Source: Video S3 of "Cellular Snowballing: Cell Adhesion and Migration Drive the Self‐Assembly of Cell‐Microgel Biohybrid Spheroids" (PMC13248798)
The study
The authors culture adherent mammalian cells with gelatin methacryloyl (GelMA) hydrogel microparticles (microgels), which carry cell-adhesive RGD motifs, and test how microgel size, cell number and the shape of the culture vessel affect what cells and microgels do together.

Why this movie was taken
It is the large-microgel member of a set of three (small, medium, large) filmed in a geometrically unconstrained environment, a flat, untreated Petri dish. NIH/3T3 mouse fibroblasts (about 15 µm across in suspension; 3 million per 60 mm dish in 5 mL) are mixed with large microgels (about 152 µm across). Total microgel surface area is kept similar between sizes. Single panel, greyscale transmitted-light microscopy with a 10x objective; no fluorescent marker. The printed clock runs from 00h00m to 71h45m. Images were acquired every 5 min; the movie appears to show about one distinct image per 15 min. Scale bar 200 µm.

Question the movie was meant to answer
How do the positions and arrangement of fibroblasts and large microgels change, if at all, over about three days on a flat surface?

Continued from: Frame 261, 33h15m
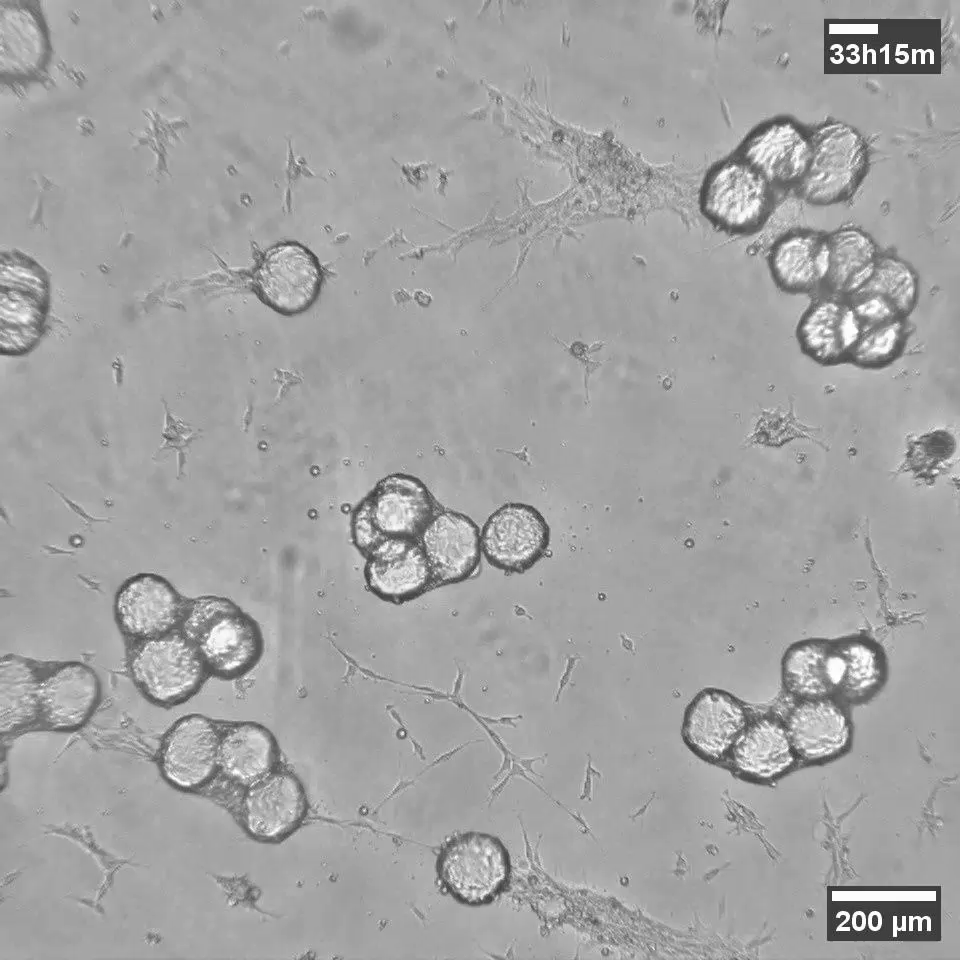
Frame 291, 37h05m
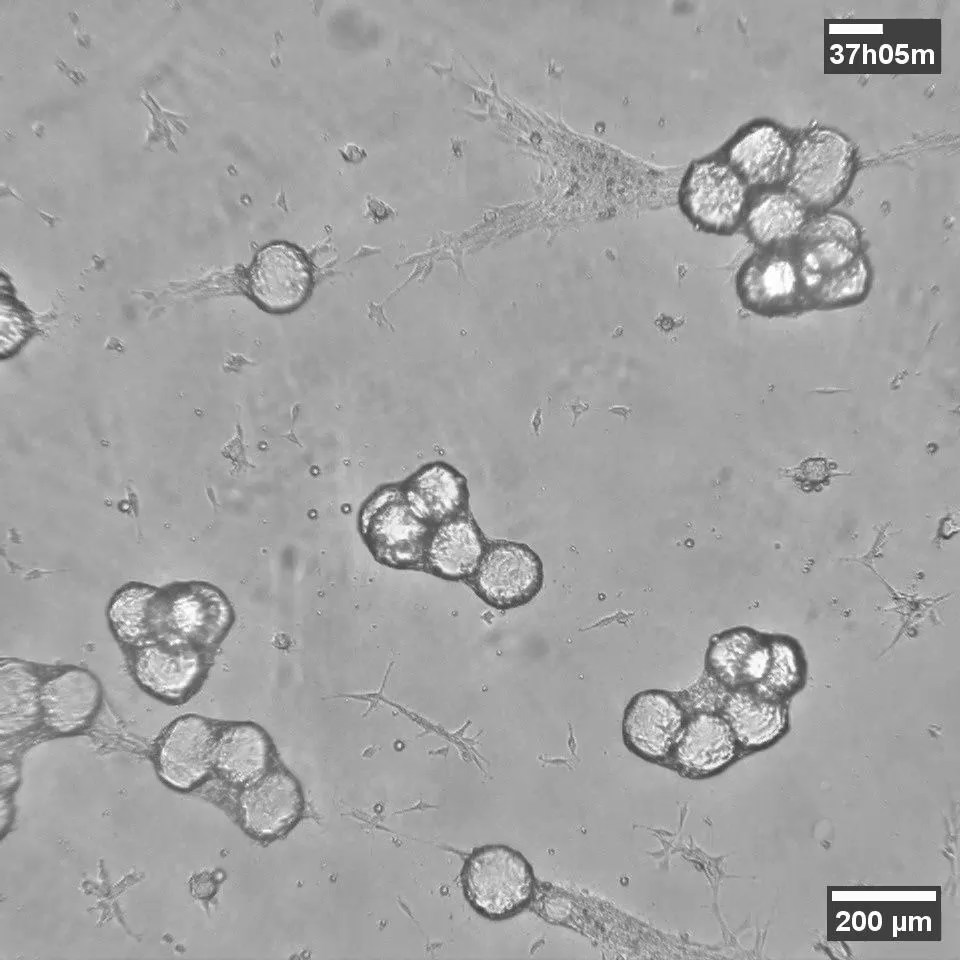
The fibroblasts have now joined whole groups, not just single microgels. The space between the upper right stack and the folded five, which cells appeared to span, closes as one of the five nests into the stack's notch, largely by 35h50. They form one dense assembly of about eight. The five move roughly 100-150 µm at well under 1 µm/min, consistent with actomyosin-driven bridge shortening rather than chance rolling.

The former lone microgel stays with the central cluster as it turns, and a concave cell neck now spans their contact, so this encounter has become a joint. In the right-hand arc, the web fills more of the notch; the arc creeps, then shifts about 70 µm after 36h20 without losing members.

On the left, the cluster of four meets the trio rim to rim by about 34h20 and is still there at 35h25, but has drawn back to a gap of about one cell by 37h05. No bridge is visible, so even an hour of apparent contact does not guarantee a joint. Near the bottom, the single microgel moves about 50 µm toward its dish colony while the strand to the trio becomes discontinuous. The colony seems to be winning the tug-of-war.

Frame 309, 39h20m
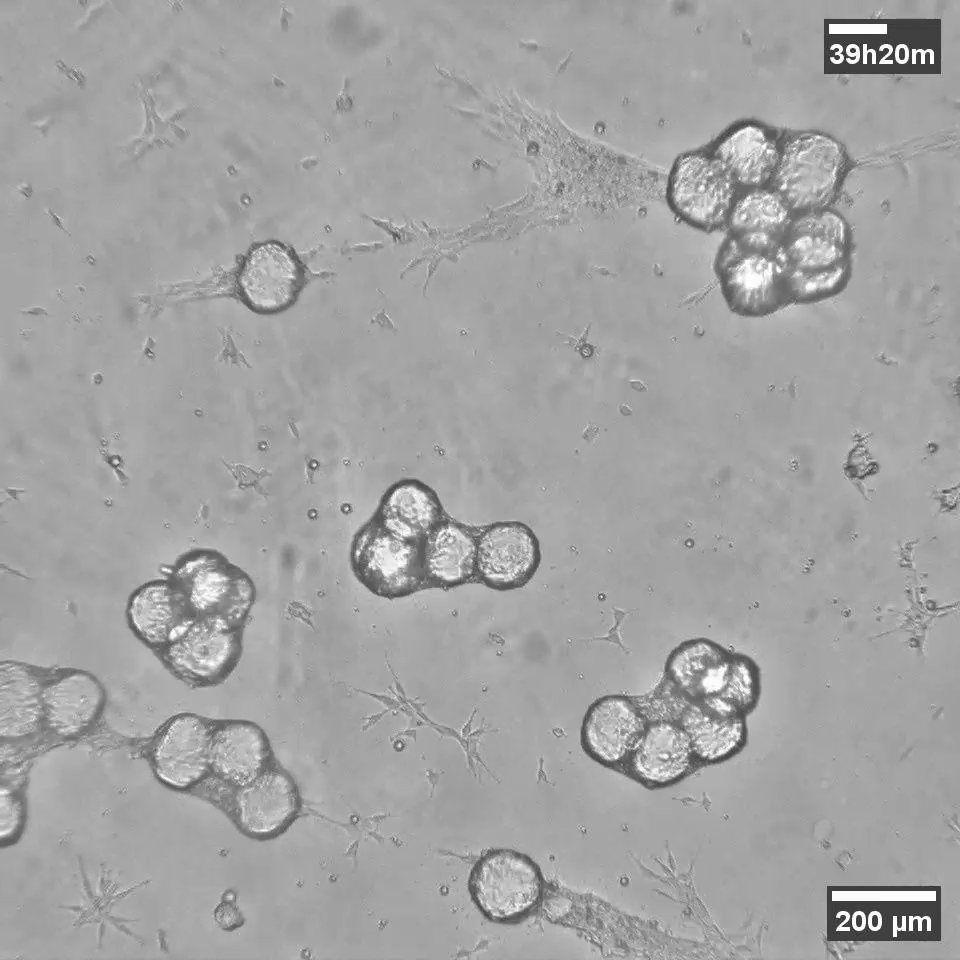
The fibroblasts are now tightening existing assemblies more than making new ones. In the upper right assembly, the lower microgels tuck further under the nested one as the whole mass moves about 20-35 µm toward its strand, giving a rounder outline. That fits continued actomyosin shortening of bridges and strand. The central cluster's newest member swings into line with its neighbour, and cells span their neck more broadly, so this recent joint is probably being reinforced as it bends.

The right-hand arc creeps steadily by about 75 µm, near 0.6 µm/min, with its web intact. That pace allows cell traction, although no strand to the dish is visible.

The left cluster of four gradually turns, reveals its hidden fourth member late on, and moves away from the trio, widening their gap to roughly 50-60 µm. Without a visible bridge, nearness still does not commit groups to merging. At the bottom, the single microgel edges another 15 µm or so toward its dish colony, and its strand to the trio stays broken.

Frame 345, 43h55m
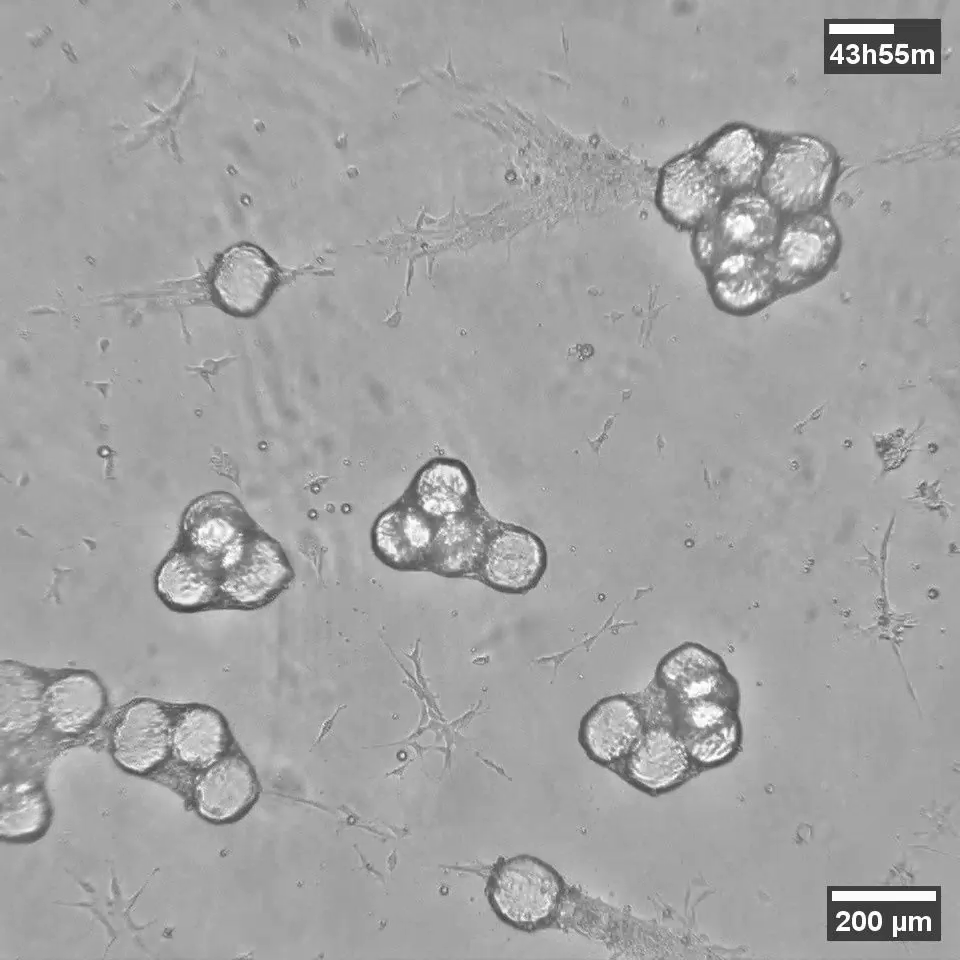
The fibroblasts are drawing the lower left groups together along a living tether. The trio, formerly almost stationary, is pulled about 80 µm toward the strand-linked pair, which barely moves. The gap shrinks to roughly 10-20 µm and is filled by cells. About 0.3 µm/min fits actomyosin traction, and the trio's thin strand on the opposite side lengthens as it leaves.

The unlinked cluster of four instead tips over, mainly between 40h00 and 40h55, into a compact triangle with its fourth member stacked. It then continues away from the trio, widening their gap to about 170 µm. This contrast strengthens the case that strands, more than nearness, decide which groups merge.

The upper right assembly packs into a rosette around the nested microgel. Two single microgels each shift about 40-50 µm toward their own dish colonies: the upper left one tapers where cells attach, while the bottom one continues its earlier move. Dish-anchored cells can therefore also pull microgels away from potential partners.

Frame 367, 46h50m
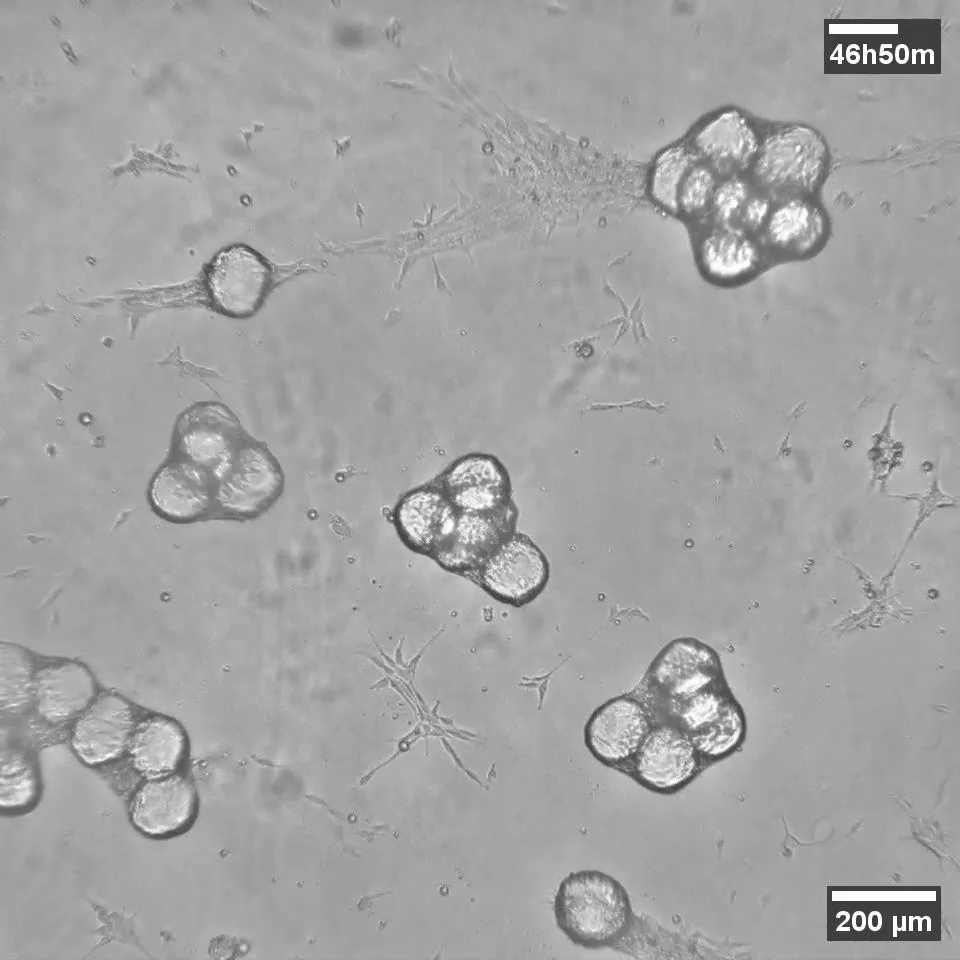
The fibroblasts' tug-of-war contests are being settled as opposing tethers fail. In the lower left, the trio's members move roughly 70-125 µm, its free end most, and it docks with the strand-linked pair, forming one arched chain. The trio's opposite strand thins to a thread and parts between 44h50 and 45h10, leaving its anchored end on the dish. The trio moved before and after the break, so actomyosin pulling by the cells in the closing gap probably overcame it.

The bottom microgel barely moves until 45h10, then jumps about 65 µm toward its dish colony by 45h20, and the cell processes on its opposite side let go in the same step. It then slows, covering only about 55 µm more. That jump and decay strongly suggest release of stored tension. By contrast, the upper left microgel, gripped on both sides, hardly moves; its right-hand cells now almost reach the long strand from the rosette, a possible new bridge.

The left cluster of four travels about 170 µm farther from the trio without a visible tether, so its driver remains unclear. The right-hand arc is almost unchanged.

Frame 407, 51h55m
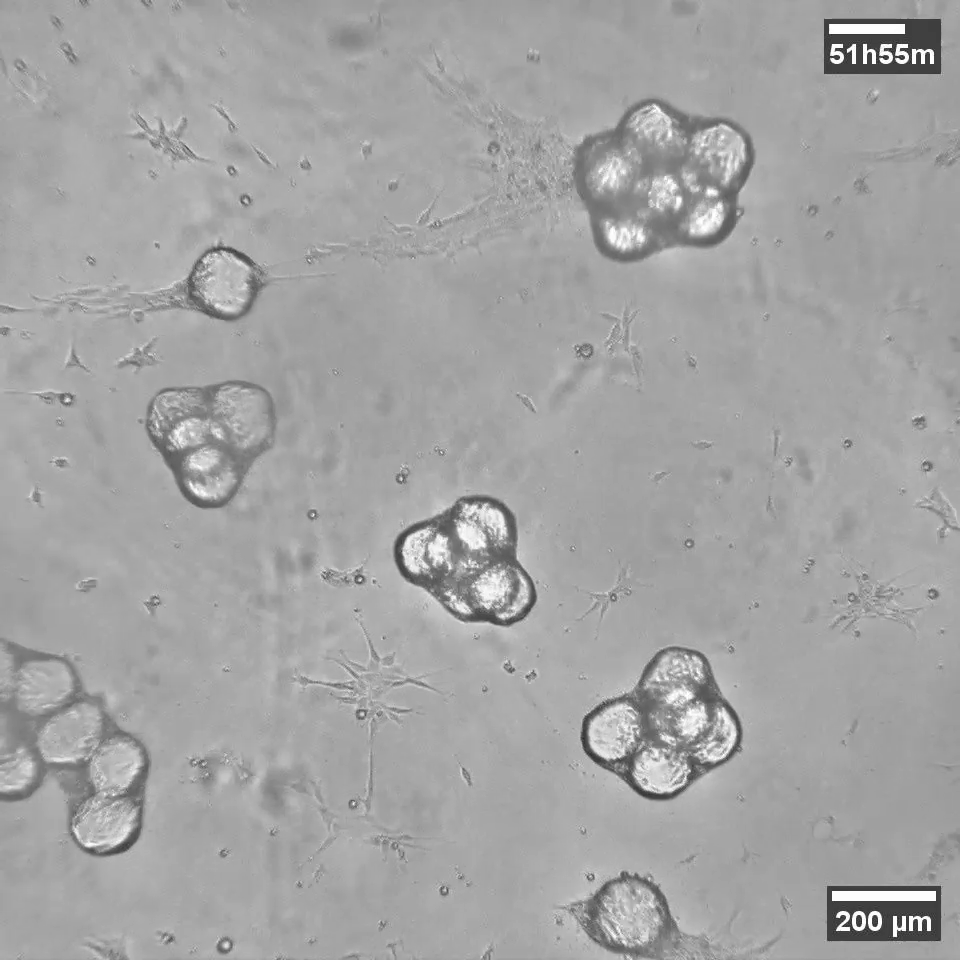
The fibroblasts' remaining tethers are resolving by failure, while their joints fold open groups shut. The upper right rosette barely moves while a thin strand still holds its far side. That strand parts between 50h05 and 50h20, leaving its anchored end on the dish, and the rosette then shifts about 80 µm toward its broad fan of dish-anchored cells by 50h50 and roughly 60 µm more by 51h55. Break first, then fast-then-slow motion starting above 2 µm/min, fits release of stored actomyosin tension, as with the bottom microgel, which now creeps another 80 µm or so toward its colony.

The lower left chain moves about 100 µm steadily, near 0.35 µm/min, largely closing its arch against the neighbouring microgel. The central cluster tucks its newest member under or over the others, and the right-hand arc draws a bright, overlapping member into its notch. Both become more compact without visible dish strands, so pulling within the groups probably suffices.

The upper left microgel's possible bridge has not formed: its right-hand cells thin to a thread as it shifts about 30 µm the other way. The left cluster pivots about 50° almost in place with its members unchanged, gradually throughout, still without a visible tether, so cells underneath probably turn it.

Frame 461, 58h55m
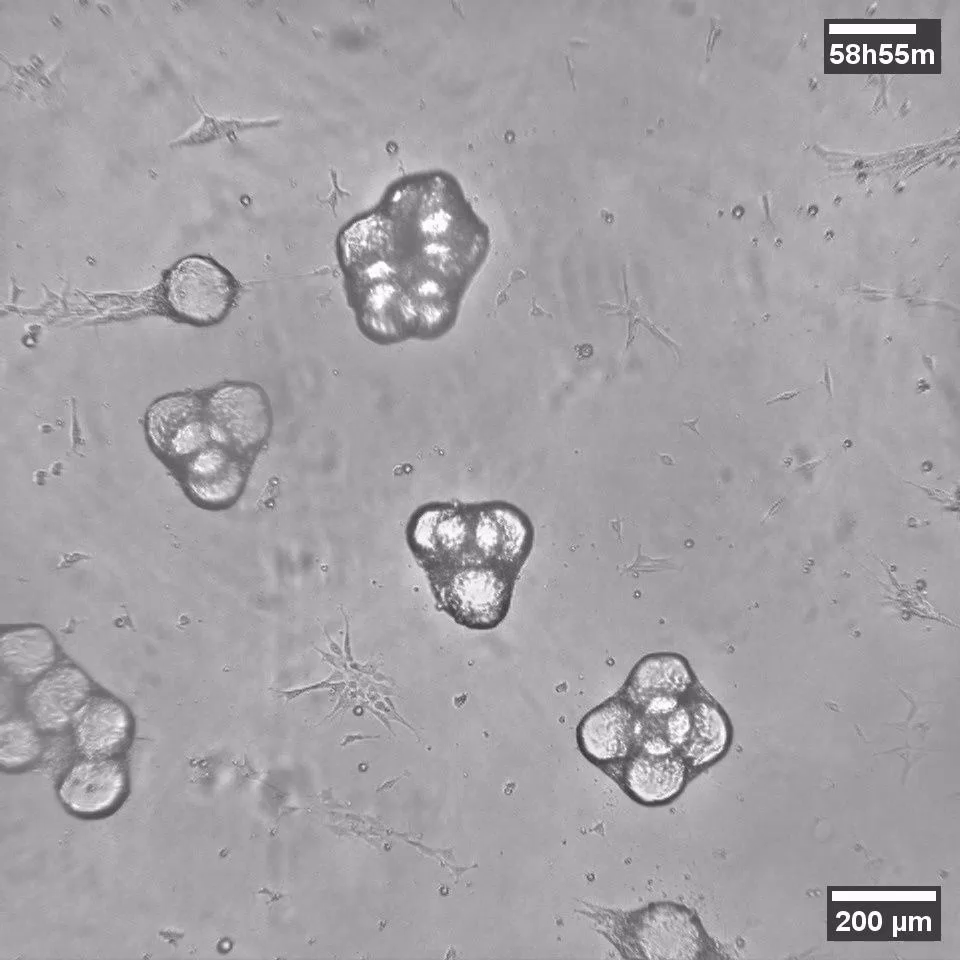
The fibroblasts are hauling the upper right rosette along its own tether. It creeps about 155 µm toward the narrowing fan until 55h25, near 0.75 µm/min, then moves roughly 310 µm by 56h30 while its outline changes. No opposing tether remains to snap, so uneven actomyosin pulling probably tips it into a roll over the strand, perhaps helped by part of the fan peeling off. It then pauses with the remaining spread cells fringing its lower edge until 58h00. By 58h20 it has moved about 155 µm sideways over them, near 8 µm/min, and covered them. Cells that were its anchor are now mostly on or under the assembly, probably after pulling it over onto themselves.

Elsewhere compaction dominates. The right-hand arc is now a near-symmetrical diamond with its stacked fifth microgel centred, the central cluster turns into a tighter triangle, and the lower left chain curls further around its web-filled notch.

The single upper left and bottom microgels shift another 50 and 80 µm respectively toward their dish colonies. The upper left one's thread now ends near the rosette, without a clear join. The untethered left cluster hardly moves.

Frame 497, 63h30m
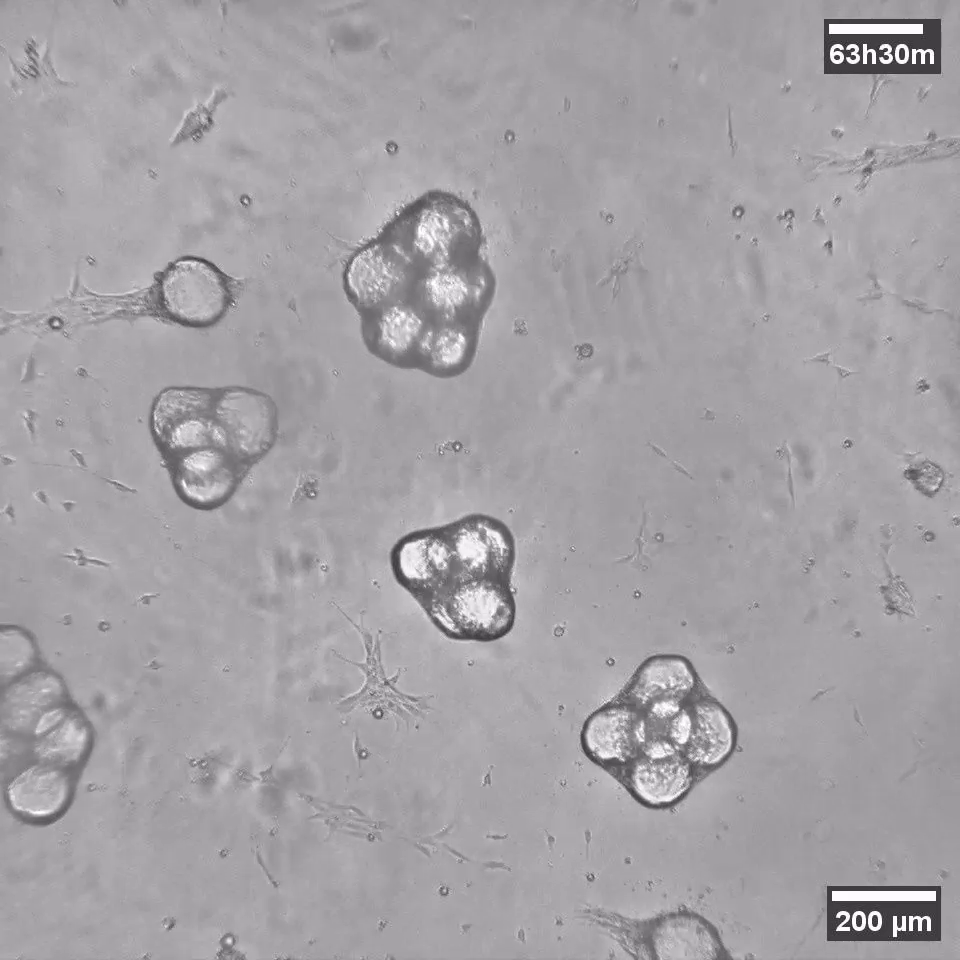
The fibroblasts are now mostly remodelling finished assemblies, with no new microgel joins visible. The rosette turns slowly and drifts about 50 µm, near 0.2 µm/min, changing its internal pattern and lengthening slightly. From about 61h05, cell processes fringe its upper left rim, so it is probably regaining a dish anchor. It does not yet move toward them.

The upper left microgel's thread disappears by about 61h05, yet the microgel shifts under 10 µm. With no recoil, that thread probably carried little tension, and the possible bridge to the rosette is lost.

The left cluster's upper notch flattens, as expected if cells fill it and contract. The central cluster turns gradually by roughly 15°, while the diamond holds its shape, suggesting balanced tension. The lower left chain's end swings up to 100 µm, mainly after 60h25, at a traction-compatible pace.

On the dish, several colonies at the right contract into clumps. The central star narrows by 60h25, then spreads again, so its grip is still renewable.

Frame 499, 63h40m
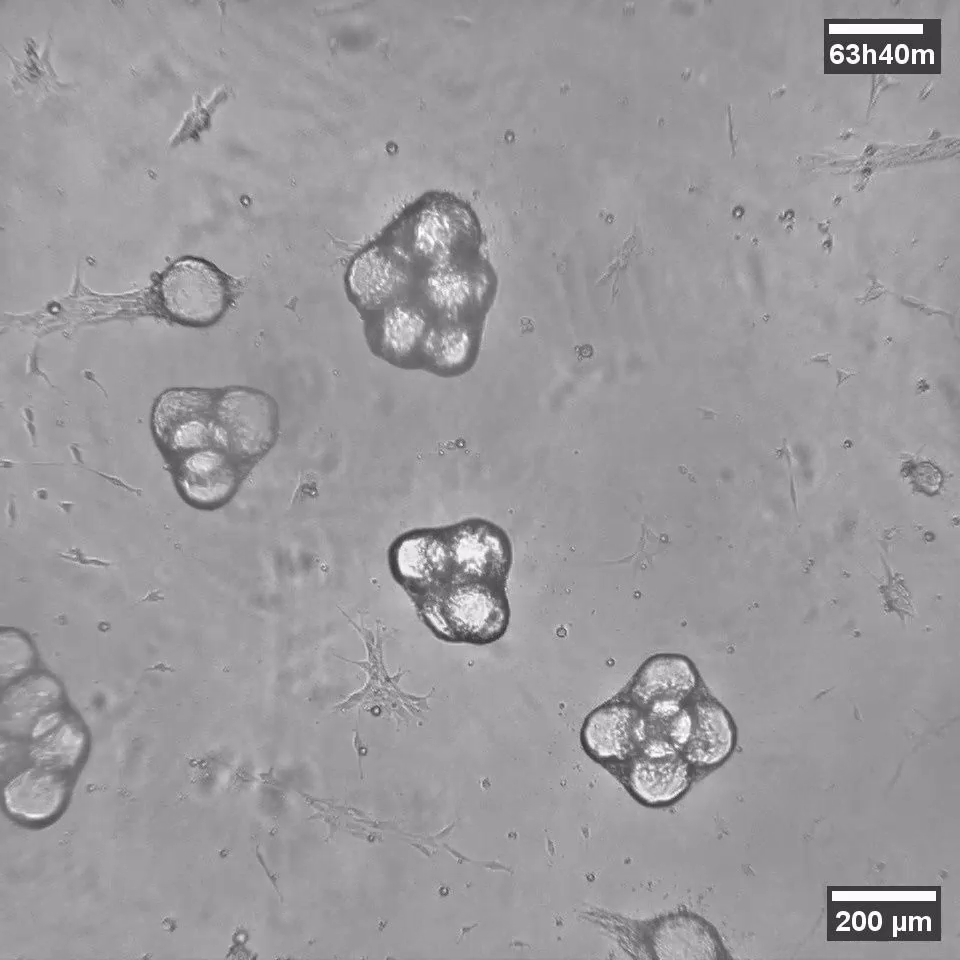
The fibroblast-bound assemblies are in a slow remodelling phase: little changes in these ten minutes, and no joint forms or breaks. The central cluster moves most, turning clockwise by only about 5° as its lower member shifts about 10 µm sideways. That is roughly 1 µm/min, and the cluster keeps its rounded-triangle outline. This reverses its slow anticlockwise turn of the previous hours, so the balance of pulls on it has probably shifted among cells around or beneath the cluster, although slight settling or tipping cannot be excluded over so short a time.

The lower left chain's free end also shifts by up to 10 µm, while the left cluster, the diamond and the two tethered single microgels hold almost still. Neighbours moving differently argues against a common stage shift. The rosette moves only about 4 µm, and away from the fibroblast processes on its upper left rim, so this possible new anchor is not yet hauling it. Meanwhile, small, loosely attached cells on the dish keep changing shape, so the quiet assemblies sit among cells that remain active.

